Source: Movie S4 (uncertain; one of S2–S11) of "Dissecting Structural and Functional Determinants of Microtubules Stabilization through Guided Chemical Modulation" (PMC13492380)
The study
The authors make and compare paclitaxel-type drugs that stabilise microtubules, and test how each affects motor transport and Tau binding.

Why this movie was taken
Live undifferentiated human SH-SY5Y neuroblastoma cells were loaded with a Cy5-labelled peptide, either Cy5-DBP (binds dynein light chain LC8, retrograde transport) or Cy5-KBP (binds kinesin-1 light chain KLC1, anterograde transport), with DMSO or a drug (paclitaxel, FTX2, 1a or 1b). Which probe and treatment are shown here is not certain. Red is presumably Cy5; the grey image is presumably transmitted light. Single confocal view; two-layer z-stacks every 1.793 s for 3 min. Clock in min:s; scale bar 10 µm.

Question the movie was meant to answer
How do the labelled particles move inside the cells, how far and how fast?

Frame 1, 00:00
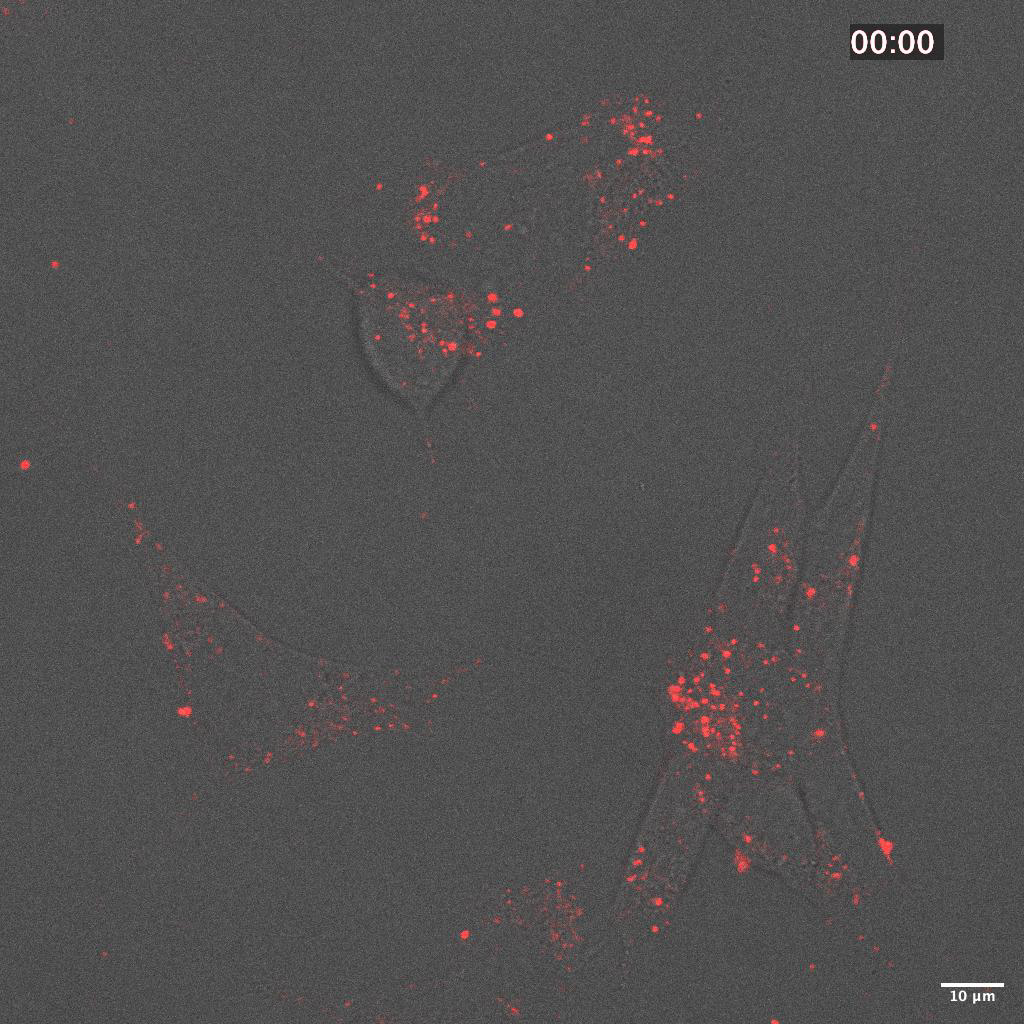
These SH-SY5Y neuroblastoma cells move cargo along microtubules, which in undifferentiated cells generally radiate from near the nucleus with their plus ends outward. From other work, kinesin-1 carries cargo toward the periphery and dynein carries it inward; many vesicles bind both motors and so pause or reverse. The loaded peptide binds either the LC8 light chain of dynein or the KLC1 light chain of kinesin-1. Taxane-type drugs bind β-tubulin inside the microtubule lumen and can alter the lattice the motors walk on, so the experiment asks whether stabilisation changes how far and how fast the particles travel.

At the start, the cells are spread and elongated, with tapering processes, and have taken up the Cy5 probe as discrete puncta. A spot this bright must hold many peptides, probably on motor-bearing vesicles or trapped in endosomes. Puncta crowd the central cytoplasm of the overlapping spindle-shaped cells, while other cells carry them on either side of a sparse zone, probably the nucleus. A few lie along thin processes and at their tips, where tracks should be most nearly parallel. Spots beyond any visible cell are probably stuck to the glass and could serve as stationary references. One frame shows distribution only, so neither direction nor probe can be inferred yet.

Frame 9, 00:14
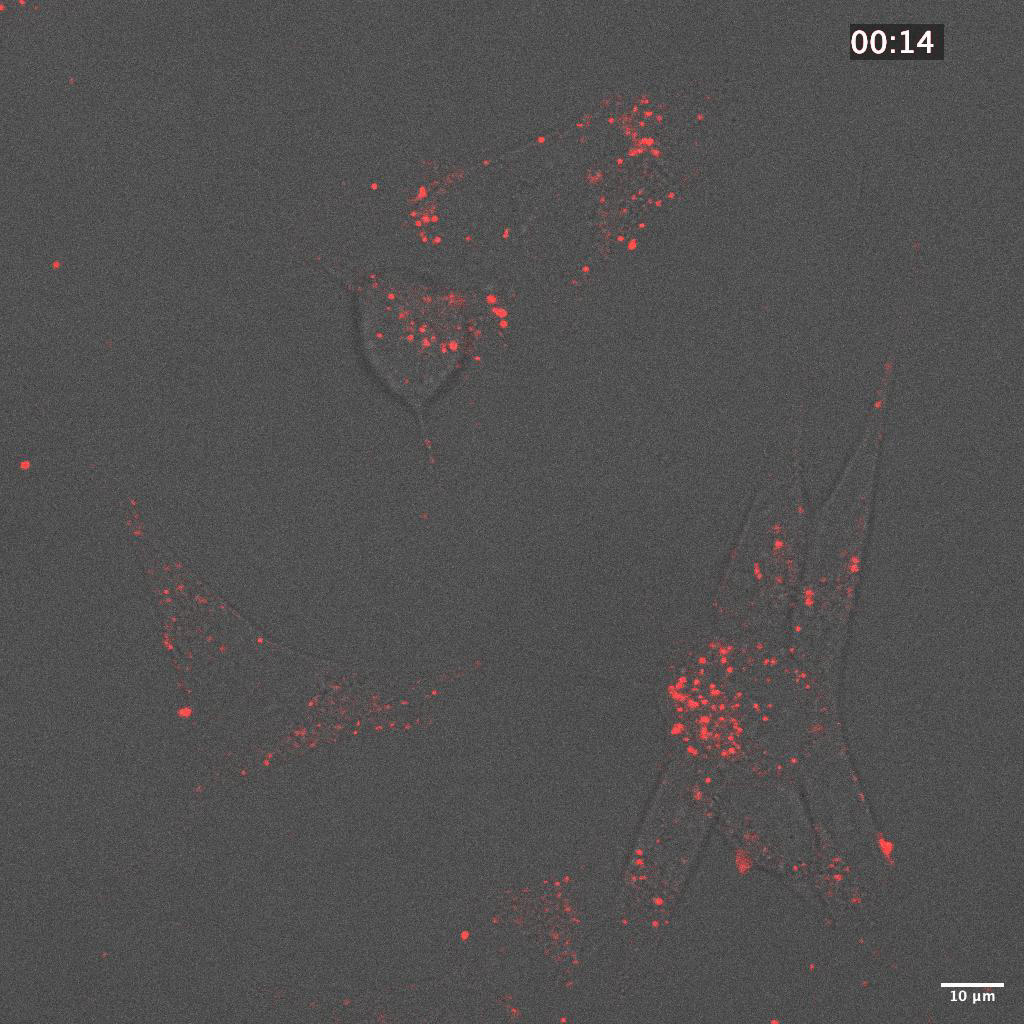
The cells are moving a minority of their cargo in short, directed runs while most of it stays put. In the thin upper process of the spindle-shaped group, a punctum travels about 3.5 µm toward the tip, mostly within roughly 5 s, and then stalls. That is about 0.5–0.7 µm/s, within the range known for motor-driven vesicles and too straight and fast for diffusion of something this large. Just outside the outline of the rounded cell, a large punctum waits several seconds, then moves about 2.5 µm and stops against a group of similar ones.

If plus ends point outward, the first run suggests kinesin. The second cannot be assigned: these large puncta lie in granular cytoplasm beside the rounded cell, probably part of a flatter neighbour, so inward and outward are undefined for them. The dense central puncta only jostle, probably because they are tethered, crowded or caught between opposing motors. Some puncta fade, which may be focus loss. Spots outside the cells hold their positions, so stage drift does not explain these runs.

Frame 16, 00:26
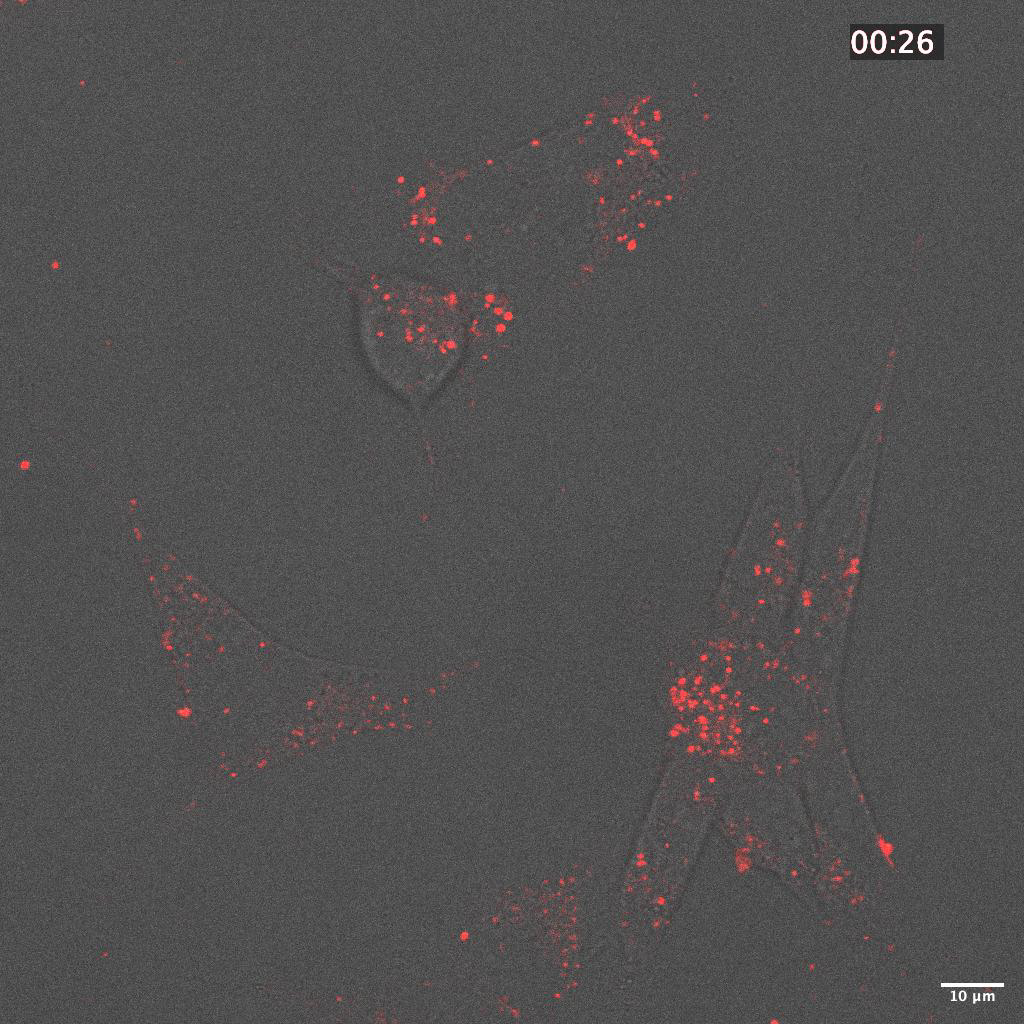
The cells continue to move cargo in isolated bursts. At one end of the upper cell, an outlying punctum travels about 4 µm toward the clustered puncta, mostly in the first few seconds, then stays beside them. A speed near 1 µm/s followed by a sudden stop fits one motor-driven run, probably by dynein if plus ends face outward, although the cell margin and track polarity are hard to see there. With the earlier inward run, this hints that cargo tends to halt where vesicles gather, but two examples are few.

The punctum that ran outward in the thin spindle process has barely moved since it stalled, so it is probably anchored, caught between opposing motors or blocked by the narrow tip. Beside the rounded cell, the large puncta separate by roughly a micrometre, showing they are distinct bodies rather than one fused aggregate. The dense central puncta still only jostle. Faint spots in the neighbouring process come and go too much to track, so they reveal no direction.

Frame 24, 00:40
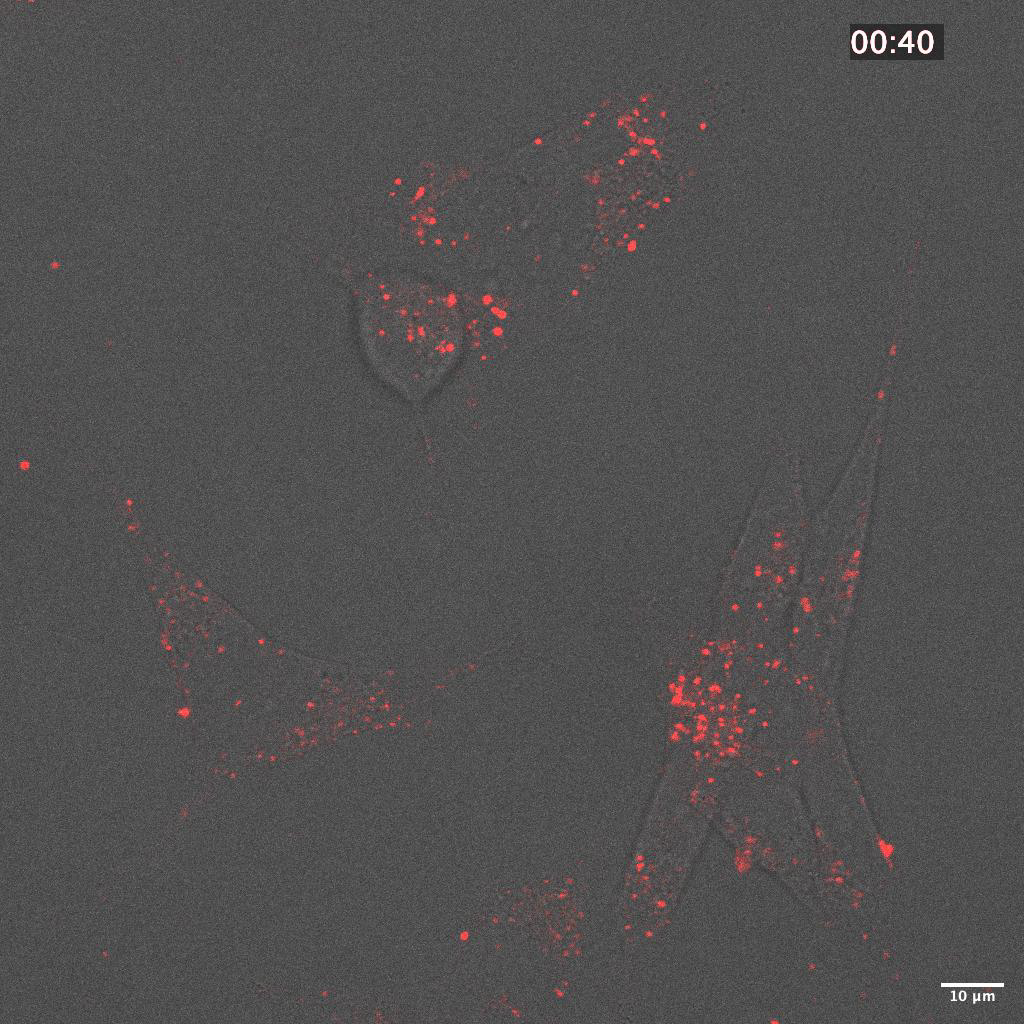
The cells restart stalled cargo in one process while a fainter vesicle runs the other way in a neighbour. In the thin spindle process, the punctum that ran outward and then stalled resumes in the same direction, advancing about 2 µm toward the tip, mostly over some 10 s. That averages near 0.2 µm/s, well below its first run. This argues against firm anchoring, and better fits motors that keep detaching, meeting obstacles or pulling against opposing motors. Its renewed outward bias suggests kinesin if plus ends face the tip, though a vesicle can carry both motors.

In the neighbouring three-armed cell, a dim punctum in the arm facing the spindle group travels about 5 µm toward the cell body, at roughly 0.4–0.6 µm/s. Dynein is the likely motor, on the same assumption about polarity.

In the spindle cell's wider shaft, a compact cluster loosens in the last few seconds into puncta strung along the process, as expected if its members sit on parallel microtubules. Beside the rounded cell, the large puncta draw close again, so their separation was reversible. The dense central group still jostles in place.

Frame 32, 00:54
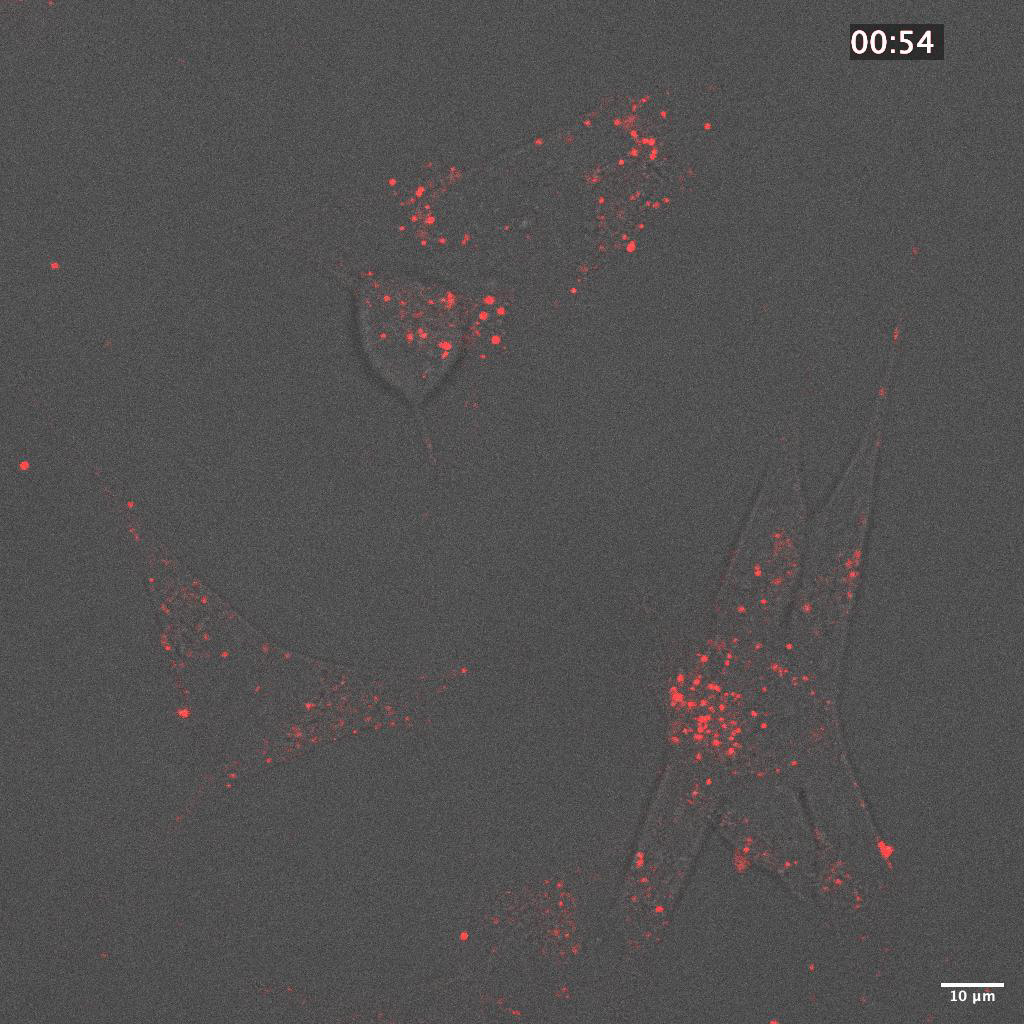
The cells keep most cargo parked, while a different vesicle creeps outward in the thin spindle process. This lead punctum lies about 6–7 µm ahead of the one that ran, stalled and restarted there. It advances about 2.5 µm toward the tip by around 00:49, near 0.25 µm/s, then slows almost to a stop. The earlier runner behind it has stalled again and barely moves, so the gap between them widens. Stretching or sliding of the whole process should carry both along, so transport of individual cargo is the better explanation. Both vesicles have favoured the outward direction so far, which suggests kinesin if plus ends face the tip. These tracks alone cannot show whether a drug or the probe itself alters that behaviour.

Near the end of the neighbouring cell's arm that faces the spindle group, a punctum instead drifts about 1.5 µm toward the cell body. At roughly 0.1 µm/s, this could be hindered dynein transport or slow movement of the arm. Beside the rounded cell, the elongated spot resolves into two bodies over 2 µm apart by about 00:49, again favouring loosely associated vesicles over fusion. The dense central puncta still show no clear net travel.

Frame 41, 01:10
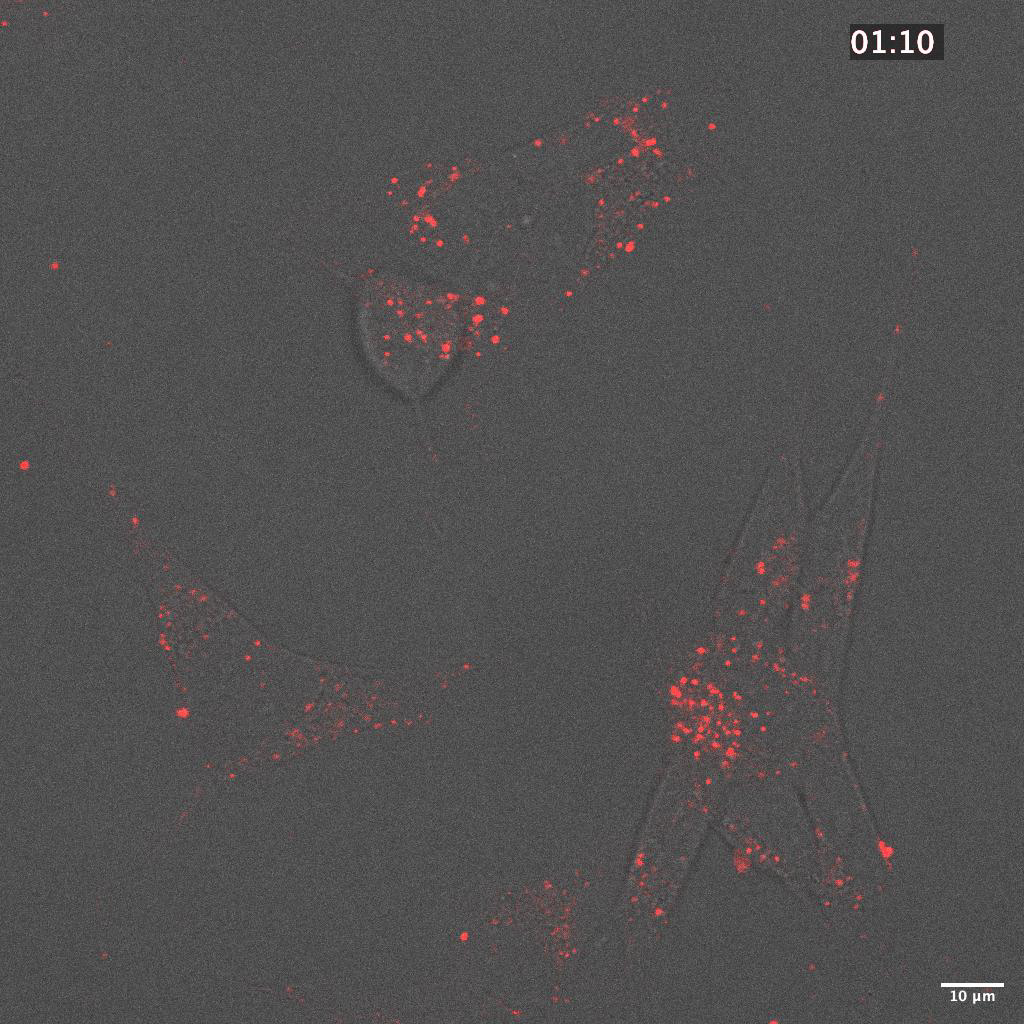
The cells move cargo both ways in one arm at once. In the long arm of the neighbouring three-armed cell, the one pointing away from the spindle group, a punctum moves roughly 3 µm toward the cell body, about 0.2 µm/s on average. Beyond it in the same arm, a dimmer punctum runs about 3 µm the other way, toward the tip, over the last 9 s, near 0.35 µm/s. Cargo farther back, including the large punctum at the cell margin, holds position. Opposite movements in one arm rule out simple retraction or extension and fit vesicles carried separately, probably by dynein and kinesin, or along microtubules of mixed polarity.

In the thin spindle process, the lead punctum stays nearly stalled while the one behind it, the early outward runner, slips back about 1 µm, too little to call a run. In the wider shaft, the cluster that had loosened draws together again, so that spreading was reversible. Beside the rounded cell, two large puncta shift 1–2 µm toward it while a neighbour stays put, so they move independently. The dense central puncta remain confined.

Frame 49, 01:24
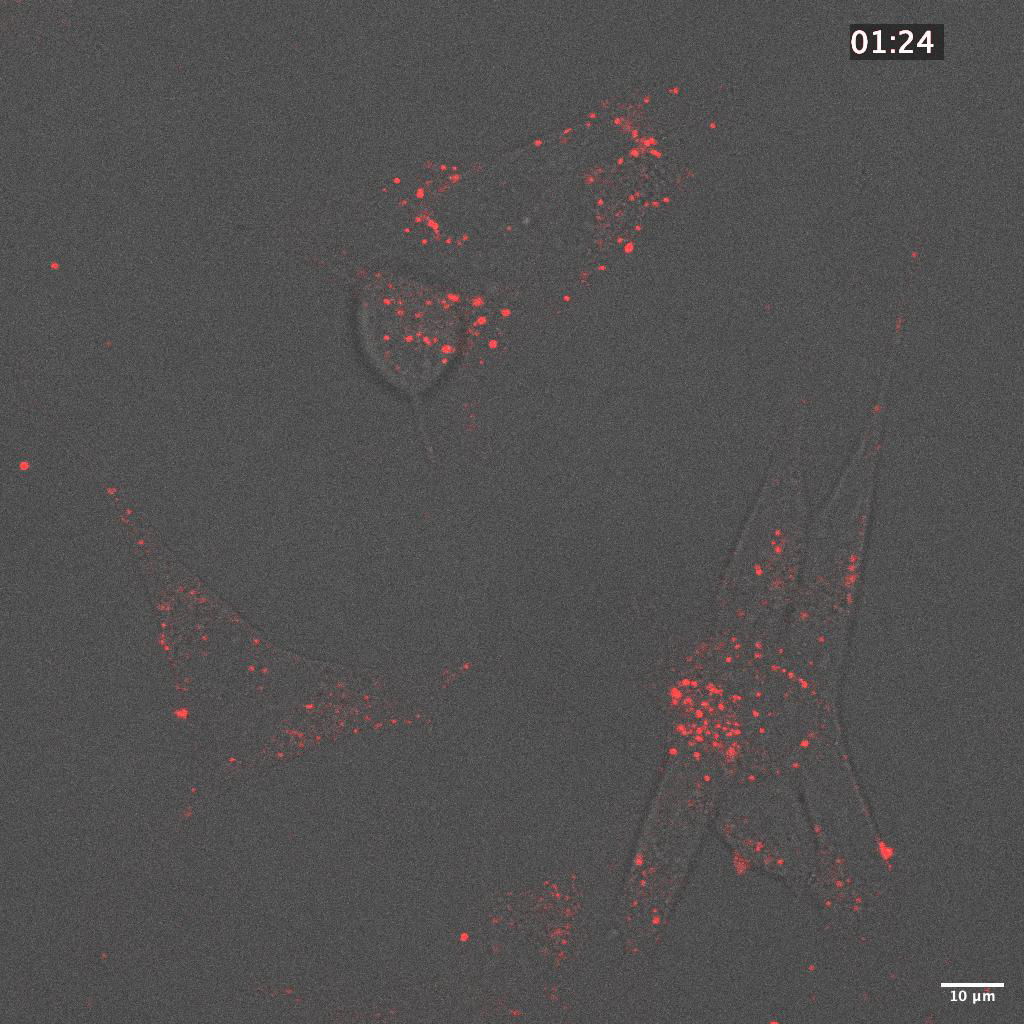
The cells now turn an earlier outward runner back and send another vesicle along a cell margin. In the thin spindle process, the trailing punctum moves a little under 2 µm back toward the cell body, about 0.12 µm/s on average. This is the vesicle that ran outward in the first 14 s, so one cargo has travelled both ways, which is best explained if it carries or recruits opposing motors. The lead punctum barely moves and the one farther out holds still, so shrinkage of the whole process would not explain it.

The fastest movement is in the upper cell. A punctum leaves the edge of the denser cluster around 01:17 and travels about 4 µm along the upper margin by 01:24, near 0.5 µm/s, toward the sparse middle of the cell. Others on that margin stay parked.

In the neighbouring cell's long arm, the inward-moving punctum gains another 3.4 µm, while the outward runner near the tip has stopped and barely shifts. That again speaks against retraction of the arm. Near the dense central group, one bright punctum appears without a traceable path, and another in the shaft fades; both may reflect focus changes. The dense group remains confined.

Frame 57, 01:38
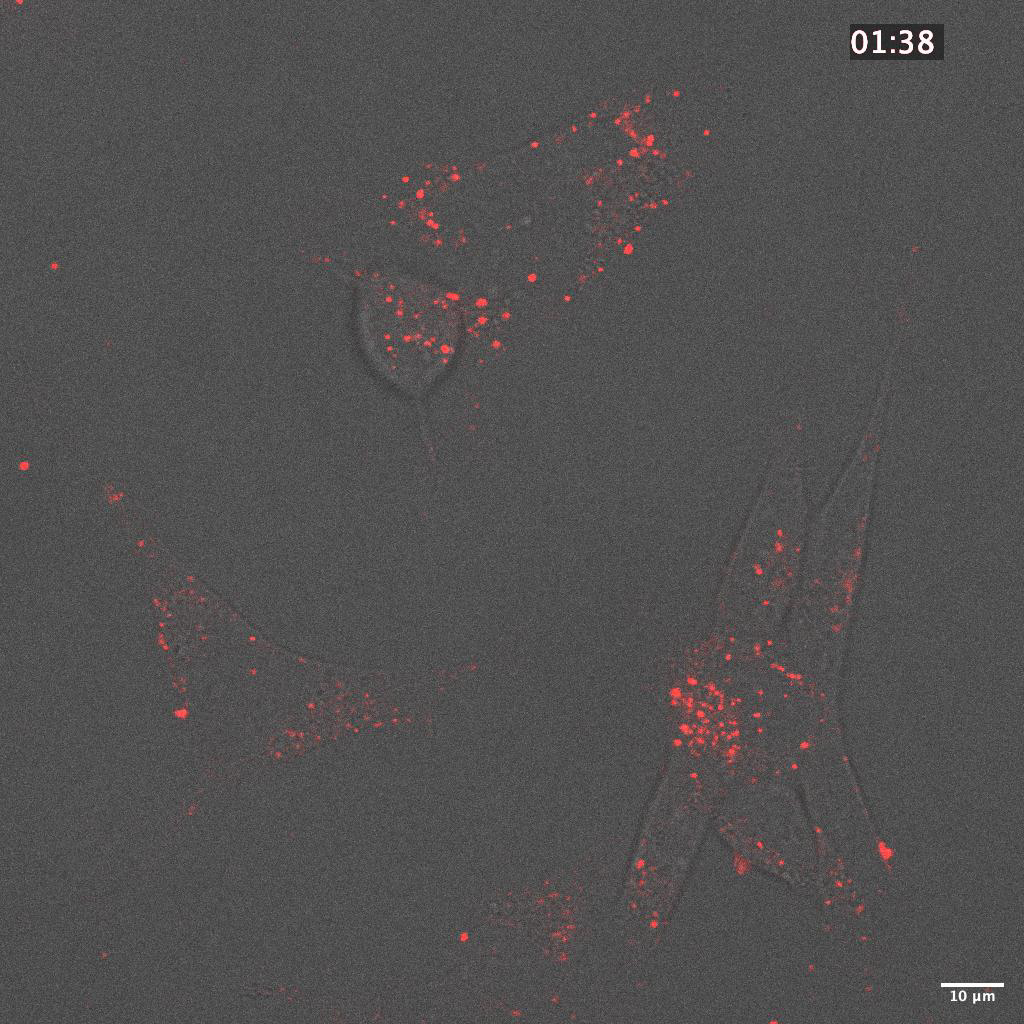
The cells run several vesicles inward in this interval. In the thin spindle process, the turned-back punctum speeds up and covers about 4.5 µm toward the cell body by 01:35, near 0.4 µm/s, passing the place where it first appeared before dimming among spots already there. Its return is now as long as its outward journey and almost as fast as the first run, so drag cannot be the whole story; dynein probably has the upper hand. Puncta farther out barely shift and fade, probably from focus loss.

Near the tip of the broader spindle process, a dim punctum comes in by nearly 4 µm between about 01:31 and 01:38, near 0.5 µm/s, while the bright puncta in the shaft stay in place. In the neighbouring cell's long arm, the punctum that had run out to the tip returns about 3.5 µm by 01:33.

Between the rounded and upper cells, a large punctum comes into view around 01:31 and moves almost 2 µm away from the rounded cell at about 0.25 µm/s; its owner is unclear, so its motor cannot be named. The dense central puncta remain confined, so most cargo still shows no sustained transport.

